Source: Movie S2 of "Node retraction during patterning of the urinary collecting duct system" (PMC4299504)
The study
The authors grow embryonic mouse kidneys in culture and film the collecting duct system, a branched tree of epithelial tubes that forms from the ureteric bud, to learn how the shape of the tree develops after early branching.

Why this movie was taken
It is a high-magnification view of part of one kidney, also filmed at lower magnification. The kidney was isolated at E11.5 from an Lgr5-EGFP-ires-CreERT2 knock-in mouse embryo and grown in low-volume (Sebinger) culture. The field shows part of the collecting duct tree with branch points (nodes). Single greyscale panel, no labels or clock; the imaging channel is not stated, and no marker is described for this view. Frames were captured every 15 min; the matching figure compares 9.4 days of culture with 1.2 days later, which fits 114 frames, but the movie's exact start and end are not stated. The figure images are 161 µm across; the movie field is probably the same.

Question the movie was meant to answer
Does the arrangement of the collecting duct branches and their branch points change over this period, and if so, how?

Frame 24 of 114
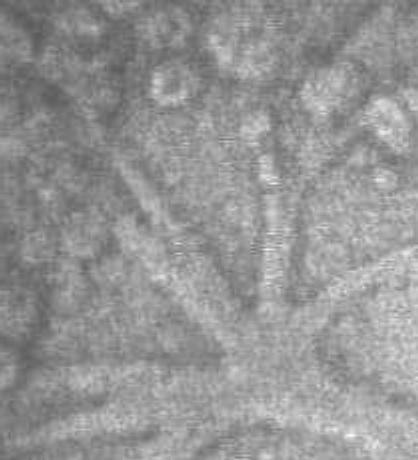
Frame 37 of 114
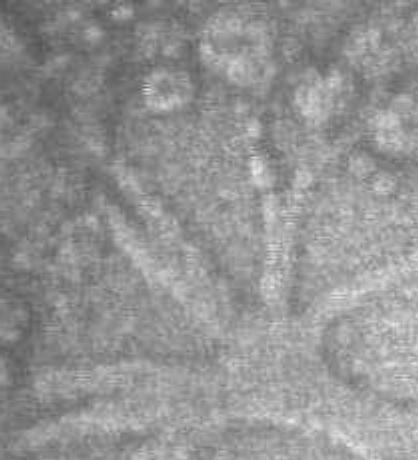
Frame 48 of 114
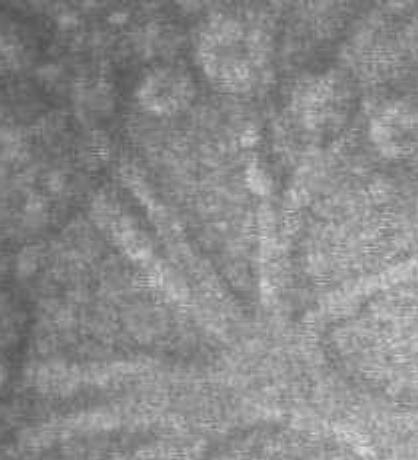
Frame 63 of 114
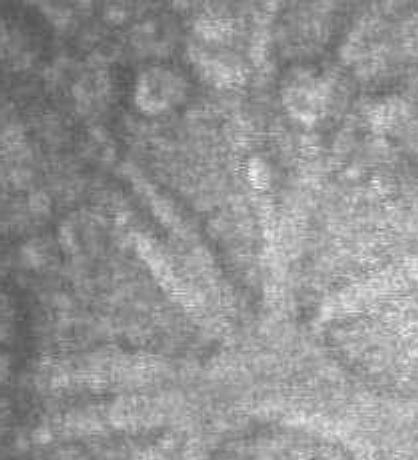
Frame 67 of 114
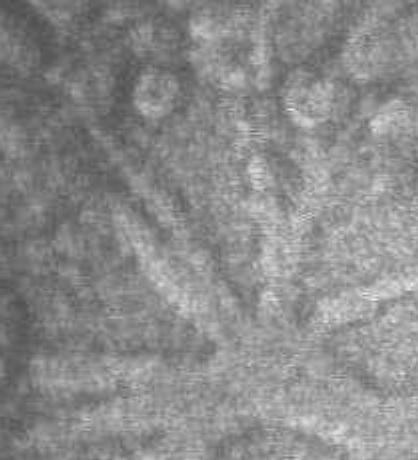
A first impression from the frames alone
The crotch passes a nearly fixed landmark, suggesting the stem splits lengthwise rather than being swallowed by the node. Seen: the dark wedge ends beside the bright patch around frames 24-26. By frames 84-104 it ends well below the patch, which has barely moved. From the earlier notes' estimates, the wedge tip travels about 30 µm in the field and the stem shortens by about 20 µm, so the stem's base moves about 10 µm. The patch moves only about 3 µm, so the patch-to-base distance holds or grows slightly. Inference: if the node were absorbing stem wall, the patch should be carried toward the node. A fixed or growing distance fits stem wall being reassigned to two limbs as the crotch runs through it, like a zip opening. That disfavours the uptake-by-node account given equal weight in the notes. Caveats: the patch may not be attached to epithelium, and limb growth could hide some uptake.

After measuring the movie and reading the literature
Kidney duct wall appears to slide into node
In a cultured mouse kidney a fork between two urine ducts slides past a spot that hardly moves, which looked like unzipping, but the duct wall itself appears to move toward the older branch point, clearly so in one shortening duct of a second kidney.

The deciding test has not been done: nobody has marked duct wall and seen where it ends up, and I could not follow crotch and wall together in the second kidney.

In one cultured mouse kidney a duct fork turns from a Y towards a V. The first reader saw its crotch slide past a bright spot on the left limb and inferred that the stem unzips into two limbs rather than being swallowed by the older node.

The observation holds for this one fork. From frame 24 to 104 the spot moves about 1 px, the crotch about 60 px and the stem's base about 16 px. Spot-to-base distance grows from 132 to 149 px as the stem shortens from about 120 to 75 px. The late crotch position is by eye. The printed scale is probably too small, since the field registers as about 378 µm wide.

The inference is not supported. The spot lies on a limb at or above the crotch, so it cannot report on the stem below. The stem's own texture later moves 20-22 px toward the node, while the spot goes slightly the other way, the base moves 8-10 px, and simulated zip stems give 2-5 px. This is weak alone: only 8-16 of 36 seeds survived, some strips gave no or opposite movement, the joining limb could imitate flow, and over frames 25-61 the few tracks were nearly static, as a zip predicts.

A second kidney, in the other culture method, is clearer. The speckled wall of branch 2, which the paper plots as shortening and arrows as retracting, moves toward the main node in 9 of 9 successive 6 h windows, 117 of 135 stem seeds, at about 21-35 µm per window, slower nearer the node. The elongating branch 3 shows no such movement in the last six windows, though it does in the first ones. Shortening branch 5 does so weakly in 7 of 9, and branch 4 clearly only in the first 3-4. So the clear case is one branch of one kidney.

What is seen is wall moving toward a node. Entry into the node, compression beside it, and the cause are untested. Trunk widening, reported in the paper and shown in Fig. 3, fits either. The spot may be loosely coupled to the wall or sit above a stretching limb.

The paper describes this retraction and suggests nodes may be absorbed, but tracks no wall material in anything I opened. Searches found no such report. Photoconverting a stem patch would decide.

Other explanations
1. Pure lengthwise splitting (zip), 15%. For: patch-to-base distance does not shrink; the crotch starts only about 10 px below the patch; texture static over f25-61. Against: late stem texture moves 4-10 times further than a synthetic zip; S5 branch 2 wall moves toward the node 9 of 9 windows.
2. Mixed: early zip-like passage (f20-50), later carriage, 20%. For: crotch fastest early, texture flow late. Against: early tracking is poor.
3. Stem shortens and widens in place with no wall entering the node. Not separated from uptake; the graded S5 speeds fit it as well, and it counts inside the best explanation.
4. Patch not attached to epithelium, about 50% as a contributor. For: discrete oval, brighter than the duct, constant dark gap beneath; the second spot above closes on it (50 to about 34 px). Against: it stays on the left limb's line.
5. Focus or projection artefact, <10%: the fork closes gradually over many hours.

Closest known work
Nearest: PMC4299504 (opened, source). Same forks and retraction, same S5 branch shown shortening, trunk widening, absorption suggested. Left as new: measured movement of the duct wall itself.
PMC12710801 (opened, passages): live cell tracking in E12.5 ureteric trunks shows rearrangement during narrowing; passages read do not describe branch-point retraction.
PMC8669669 (opened, passages): vessel splitting by pillars and its reverse; not kidney ducts.
Abstract openings only: PMC4760680 (directed movements at ureteric tips), PMC10300433 (retrograde cell flow from tip into mammary duct), PMC3219680 (Cer1 and ureteric tree layout).

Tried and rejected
- Fixed-column kymographs: drift mixes crotch and wall.
- Automatic crotch detection: fails late.
- One-dimensional and plain PIV velocities: scattered, sometimes opposite in sign (-0.6 px/frame over f30-60), stroma lines at times as fast; not used alone.
- Left twin-duct node in S2: no usable bead.
- Other nodes in S0: no trackable patch.
- First S5 run gave no output; rerun, then extended to 9 windows with branch controls.
- 'Flow into the node' as a shown result: narrowed to 'toward', because entry was not tested.

